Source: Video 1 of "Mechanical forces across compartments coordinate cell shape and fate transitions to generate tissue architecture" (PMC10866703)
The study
The authors image the skin of intact mouse embryos and combine this with mechanical measurements, genetic manipulations and computer modelling to study how the hair follicle placode, a local thickening of the epidermis that gives rise to the hair follicle, takes shape.

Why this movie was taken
It is part of the basic description of tissue movement at embryonic day 14.5 (E14.5), with no drug treatment or myosin deletion. The embryo carries a membrane-targeted Tomato reporter (R26R mT/mG), so cell outlines appear bright in greyscale. The view is in the plane of the basal epidermis. According to the text, the movie concerns placodes and the tissue around them; no placode is outlined in the frames. Left: the membrane signal. Right: the same field with green arrows from particle image velocimetry (PIV), which show the local direction and size of movement; the first frame has no visible arrows. Spinning disk confocal, ×40 air objective, one frame every 10 min for 3 h 50 min; clock in h:min. Scale bar 20 µm.

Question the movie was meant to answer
How, if at all, do cells in and around an E14.5 placode move within the plane of the basal layer over several hours?

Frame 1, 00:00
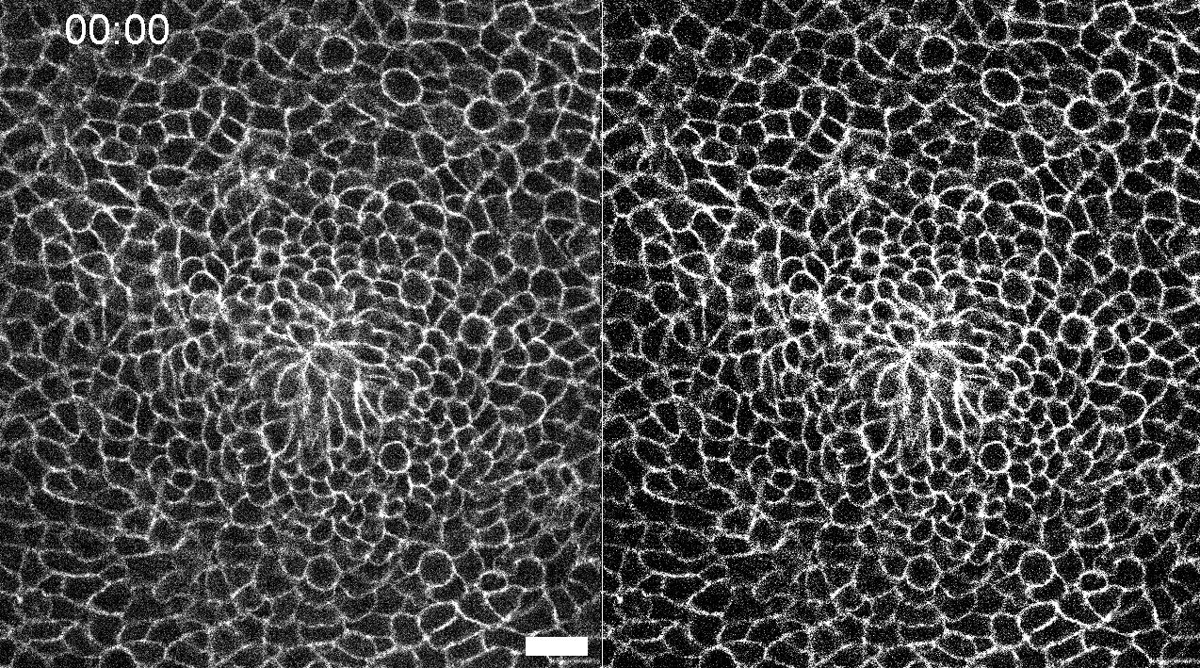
This is the basal epidermis of a living E14.5 mouse embryo, a sheet in which a hair follicle placode is being shaped. Placode cells are specified by Wnt, Eda and FGF signalling between epidermis and the mesenchyme below. From other work, they become tall and columnar, largely leave the cell cycle, and gather partly by directed migration and compaction (PMC12768271) while a dermal condensate forms beneath them. Actomyosin tension within the placode and in its surroundings could help bend the tissue inward. Here the system is unperturbed, and the test is whether cells stream within the plane, and in which direction.

The placode is probably the central cluster, already organised before recording starts. Its innermost cells are drawn out and arranged radially, their tomato-labelled membranes converging on one main bright focus, with a second bright meeting point about 17 µm away, as expected if cells lean or narrow toward shared points. Around them sit small, tightly packed profiles, consistent with columnar crowding, although a flat optical section through tilted cells also changes apparent size and shape. Farther out, interfollicular cells are broader and polygonal. Several large, smoothly round cells, mostly outside the centre, are probably rounded for mitosis, so the surrounding epithelium is still proliferating. A single frame shows this radial architecture but cannot reveal whether cells are moving.

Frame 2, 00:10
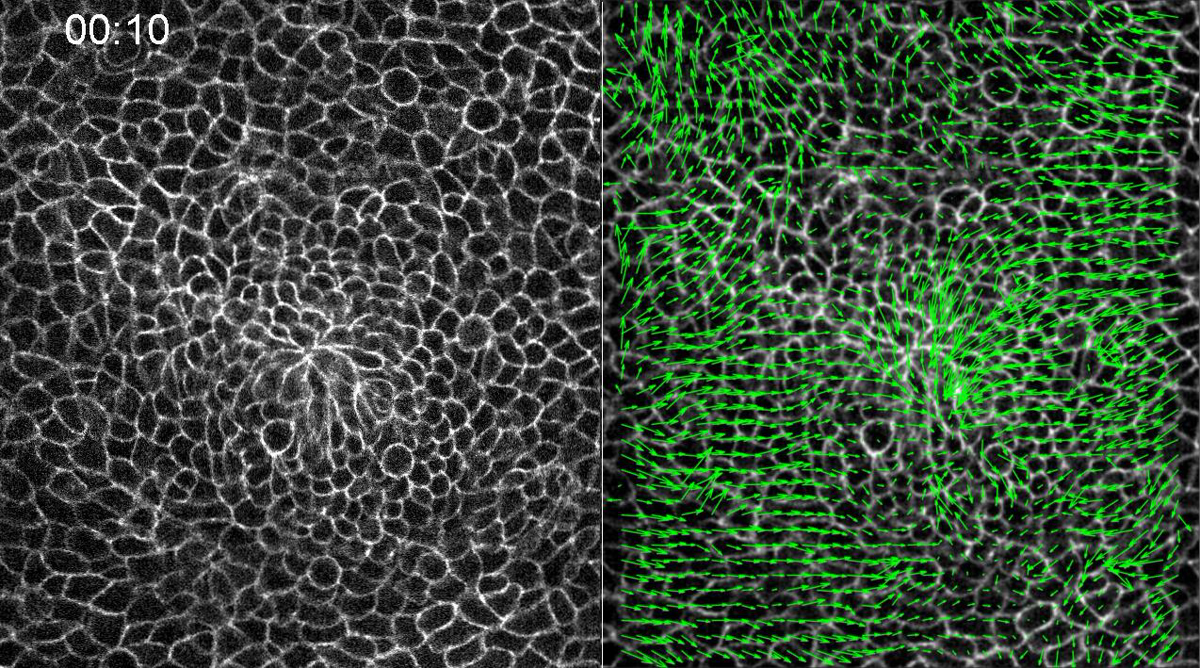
Epidermal cells on two opposite flanks of the placode are moving toward it, the first sign here of centripetal movement. PIV arrows point inward from both flanks and turn toward a sink just beside the bright focus. Real displacements are small, typically 0.8 µm in 10 min. The inflow is not evenly radial: flow below the centre is mixed, and one distant patch of epidermis moves away. Much of the motion is the whole field shortening by about 1% along one axis, which may be skin settling or deforming rather than placode pull. Yet the innermost 25 µm loses about 6% of its area, so convergence is concentrated at the placode. Active crawling by placode cells, or contractile tension on cells joined to their neighbours, could each draw tissue in. Because central cells probably lean, a small change in imaging depth could mimic convergence, so one step cannot settle the cause.

Proliferation shows at once. Far above the placode, a cell that was round gives way to two smaller adjoining cells, probably a completed division. Beside the radial cells, one angular cell has become large and round, probably entering mitosis; if it belongs to the placode, cell-cycle exit there is incomplete.

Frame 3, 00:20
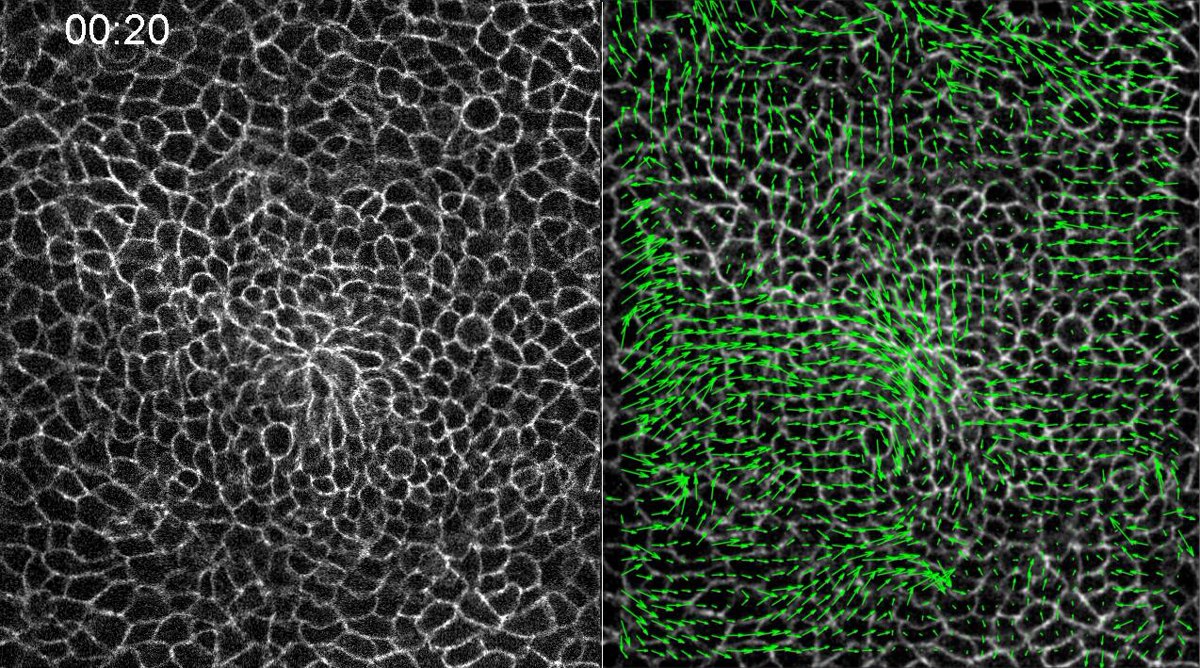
Epidermis continues to converge on the placode for a second interval, which favours sustained centripetal movement over a single jolt. The balance has changed. Cells on the flank that had weaker flow near the focus now stream in more strongly and curve past it, while inflow from the opposite flank continues but with shorter PIV arrows. The sink remains beside the focus, and motion on its lower side is still weak and mixed. Opposed flows cannot come from uniform embryo drift, although drift added to convergence could make one side look faster. Contractile pull or active migration of placode cells both remain possible, as does slow tilting of the radial cells.

Farther away, one patch of epidermis still moves outward, so the placode does not organise the whole field. Individual cells have shifted little, with no clear neighbour exchange. Well above the placode, one of the large round cells has pinched into two joined daughters, a clear division in the interfollicular epidermis. The rounded cell beside the radial cluster has become slightly oval, perhaps progressing through mitosis, but it has not yet split.

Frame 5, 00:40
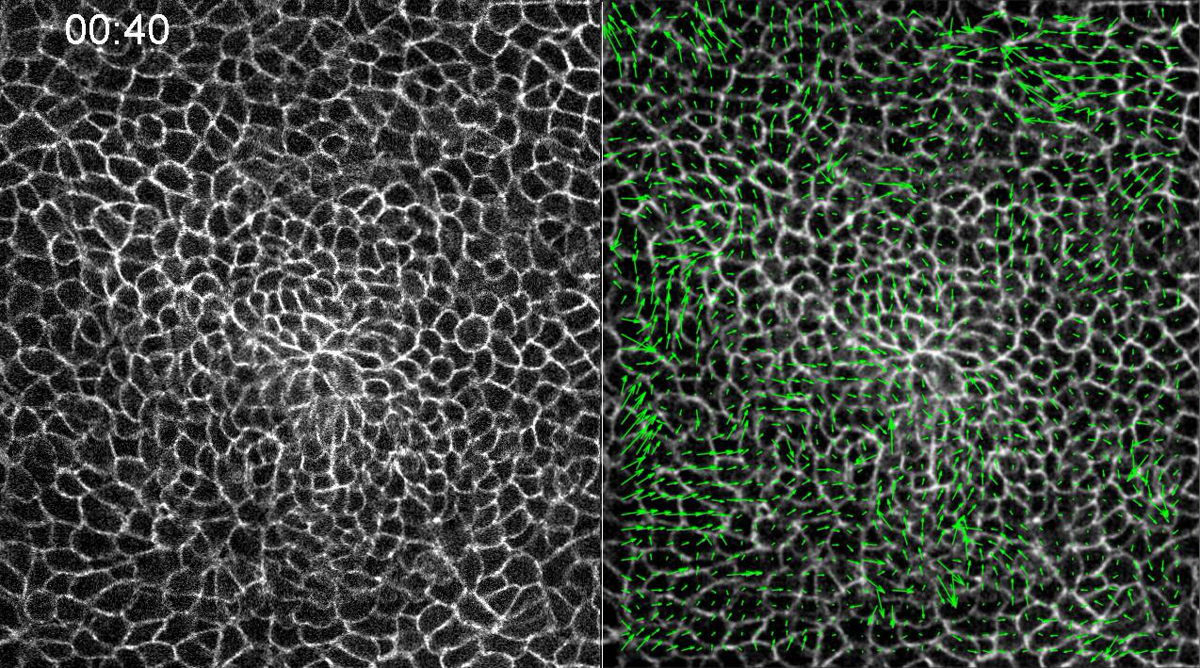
Centripetal movement of the placode first becomes more evenly radial, then slows sharply, so inflow here is unsteady. At 00:30 epidermis below the focus, where flow had been weak and mixed, joins the stream, and PIV arrows converge from several sides. By 00:40 the arrows near the focus are short, with weak inward motion remaining above it and on one flank, while the lower side is disordered again. The focus and radial cells stay in place, so slowing does not undo the architecture. Fluctuating contractility or intermittent migration could explain this, as could changing focal depth superimposed on a steadier pull.

Division proceeds normally at this stage. A large cell far from the placode, still smoothly round at 00:30, has furrowed into two joined daughters at 00:40. The oval cell beside the radial cluster lengthens at 00:30 and is replaced by two small profiles within a shared outline at 00:40, so it too has probably divided, which would mean that cells right at the placode margin still cycle. Another round cell, on the opposite flank, remains rounded.

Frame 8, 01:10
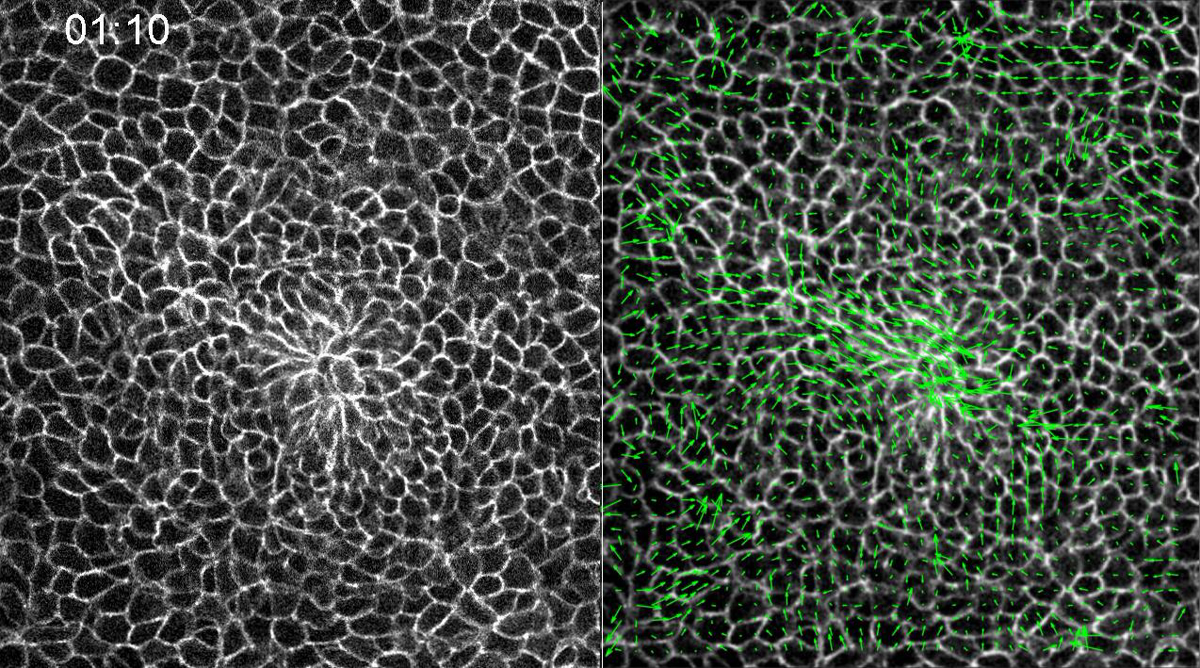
The placode resumes centripetal movement after a lull, and the pull is now strongest at its core and lopsided. At 00:50 inflow near the focus is weak, with only one flank edging inward. By 01:00 short opposing streams reach the focus, and at 01:10 one flank surges through it, meeting weaker opposing flow at a sink just beyond. The focus shifts slightly that way, toward a small rounded cluster of profiles, so it is not a fixed anchor.

The radial array has also grown: longer membranes now extend farther into the formerly compact surrounding cells. Those cells are probably leaning or stretching toward the centre, perhaps because contractility or migration is concentrated there, though a deeper optical section could lengthen them too. Tissue flowing into a sink must narrow within the plane or leave it, as expected if the placode is thickening or bending inward, but depth is not visible here.

The rounded cell on the opposite flank shrinks at 00:50 and then breaks into a speckled cluster of small bright profiles. It does not pinch into two daughters as earlier cells did, so death, or division or exit out of this plane, is as likely as an ordinary in-plane division.

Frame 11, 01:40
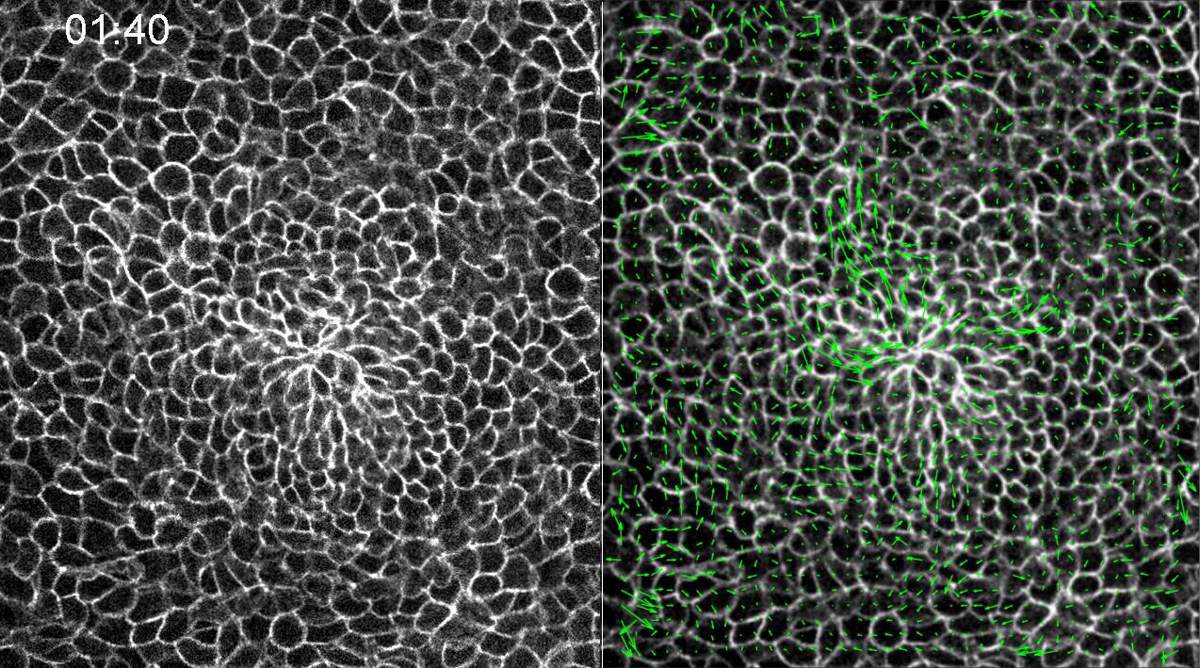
Placode movement is no longer consistently centripetal: tissue around the focus repeatedly changes direction. At 01:20 cells below stream toward the focus, but PIV arrows continue outward on its upper side. At 01:30 the upper and one lateral flank move inward while the lower side spreads apart. By 01:40 those two flanks flow outward, and mainly the opposite flank still moves in. Reversals within 10 min fit fluctuating contractility and recoil, or tilting of the cells, better than steady directed migration. Small changes in focal depth through leaning cells could also produce them.

The focus persists but shifts back toward its earlier place. Long profiles shorten above it, while cells below become more clearly drawn out, replacing the rounded cluster. The growth of the array at 01:10 therefore now looks partly like redistribution. Tension is probably rebalanced among cells that keep their common convergence.

Outside the placode, several epidermal cells have become large and round, probably entering mitosis.

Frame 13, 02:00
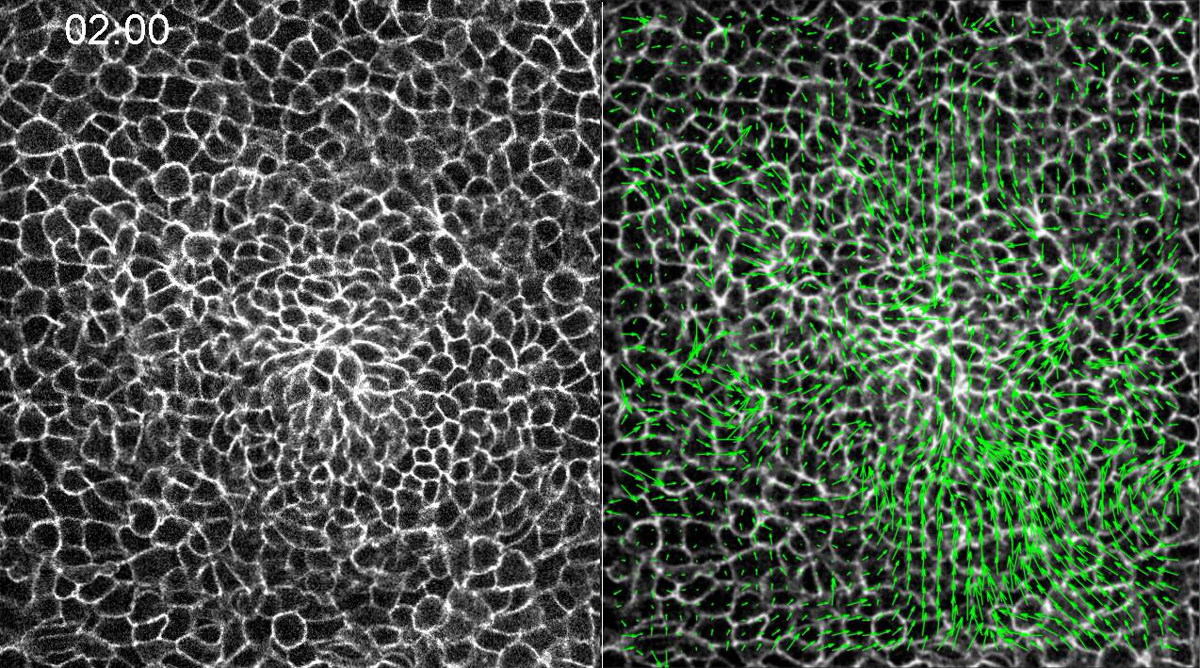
The epidermis around the placode returns to centripetal movement, and the inflow now reaches far out. By 01:50 cells below the focus and on one lower flank stream inward. By 02:00 this has become a broad, nearly parallel stream, covering up to about 0.9 µm in 10 min and joined by longer-range flow from above and weaker inflow from the opposite side. Uniform drift cannot produce opposing streams, although it could strengthen one. The convergence now lies in the surrounding ring, which loses 1 to 2% of its area in each interval, whereas the core does not shrink at all. Cells well outside the radial array move together, so tilting of central cells cannot explain the motion. Tension transmitted through cell junctions could pull neighbours along, but contraction or compression of the surrounding skin would also pack tissue against a core that yields little.

The convergence is still uneven: one patch beside the core flows outward, and the lower outer flank swirls. The focus survives with a slight shift, while cells above it look more compact and those below remain drawn out. A tight group of small profiles appears in the inflowing lower flank, through local crowding or a change in optical section.

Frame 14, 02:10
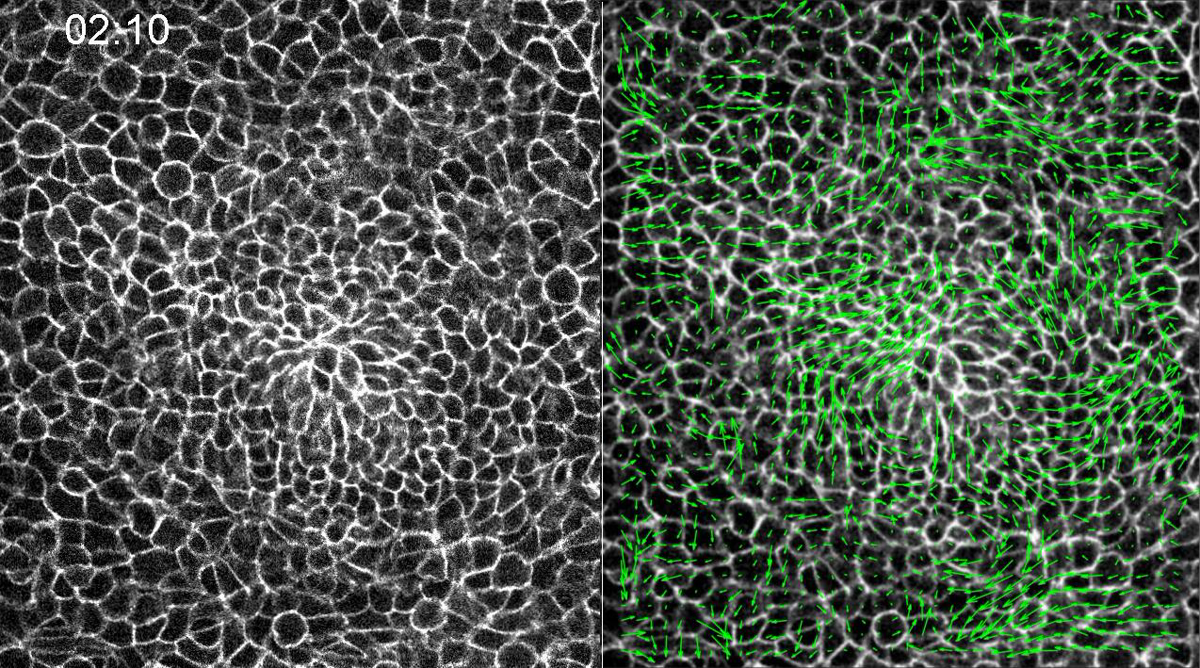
The broad inflow stops rather than continuing: the epidermis below the focus, which streamed inward at 02:00, now spreads outward and fans toward the neighbouring lateral flank. Only the opposite flank drives strongly toward the core, its PIV arrows turning upward as they pass the focus, while cells just beside the focus on its other side barely move. The lower tissue gives back only about 0.2 µm, roughly a fifth of its last advance, and the area of the ring around the core is unchanged. Slight recoil after a contractile pulse would fit, and so would shifting deformation of the skin; sustained crawling of the same cells explains the reversal less well.

The radial architecture is nonetheless sharper. Petal-like cells flank the focus and long membranes run below it, so the cells' common convergence survives opposing movements around them. They may be stretching or leaning more, but a slightly different optical section would also reveal longer profiles. Far above the placode, a separate local convergence appears, so forces outside it also contribute. Several interfollicular cells remain round, probably still in mitosis.

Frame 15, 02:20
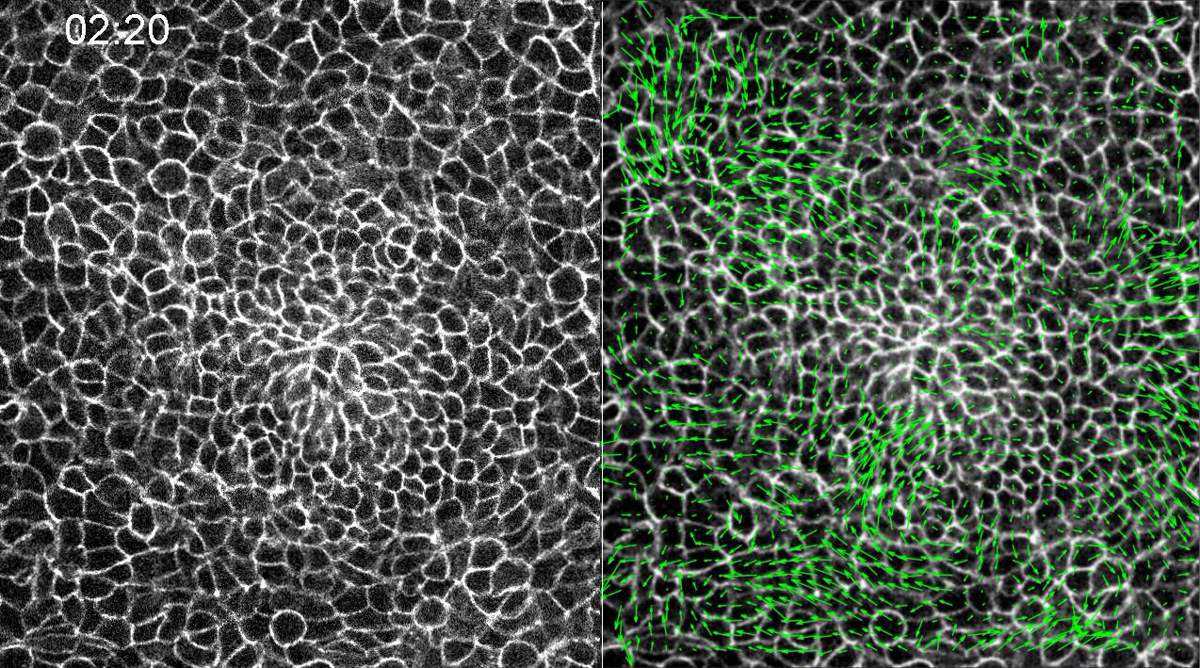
The placode's inflow switches sides again. The flank that drove toward the core at 02:10 now drifts weakly outward, while tissue below the focus, which had been spreading, streams in over a narrow band. On the opposite flank, cells close to the focus edge inward slowly, and the core itself is nearly still. Sectors thus gain ground and give part of it back within 10 to 20 min, which fits pulses of contractility with partial relaxation between them. Alternating tilt of the cells or small changes in focal depth could look similar.

The radial cells keep their shared focus, although the petal-like profiles beside it are less distinct, so their sharpening at 02:10 was probably partly a change of optical section. The separate convergence above the placode has also faded, while a strong flow appears in distant epidermis on one upper flank and the lower outer tissue slides sideways. Such short-lived outer movements suggest whole-skin deformation rather than placode pull. Several round interfollicular cells persist without visible division.

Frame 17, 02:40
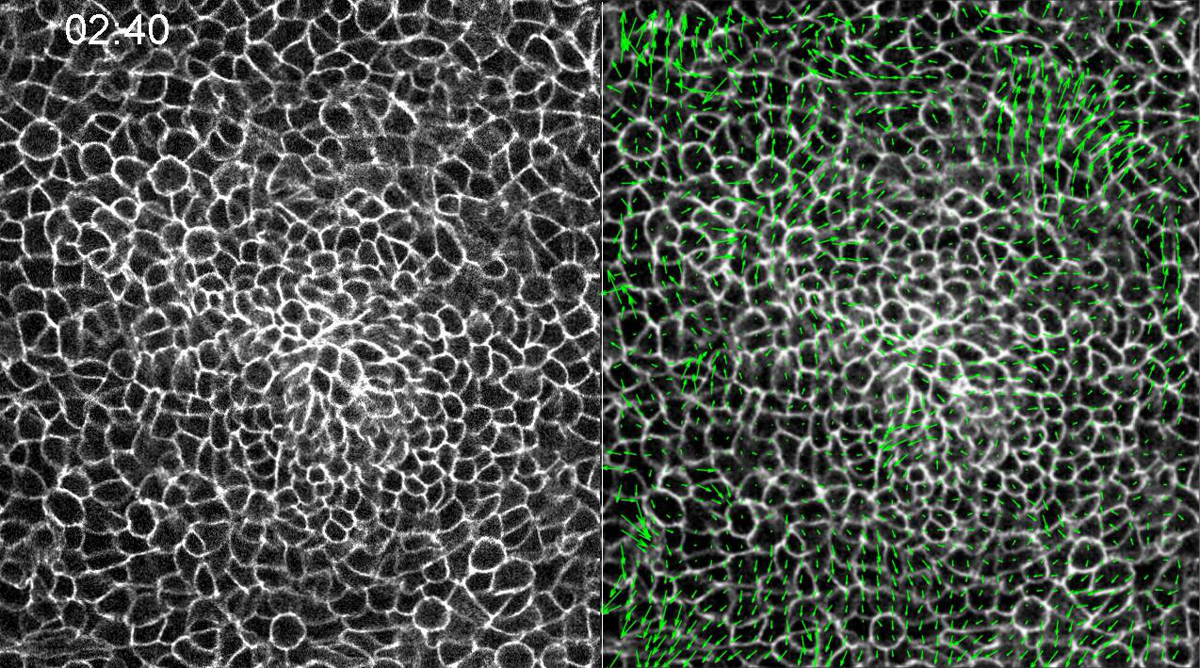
Placode tissue gives back much of its recent inward movement, then quietens. At 02:30 cells below the focus, which had been streaming in, reverse and join a broad outward flow across the neighbouring lateral flank. This is the strongest re-expansion so far: the innermost 25 µm regains about 3% of its area and the surrounding ring about 2%. By 02:40 this flow has nearly stopped: one patch below the core still moves outward, while weak inflow returns on the upper part of that flank. Relaxation after a contractile pulse would fit, but so would skin deformation, since distant epidermis also moves outward on the upper and lower sides.

The core reorganises more than it travels. Broader, petal-like cells stand out again, and the second membrane convergence, present from the start and distinct again since about 01:40, is sharp just below and beside the main focus, with small rounded profiles clustered beneath. Cells may be gathering around more than one narrow point, or a shifted optical section may be cutting their leaning ends differently. Several interfollicular cells stay round, with no division evident among them.

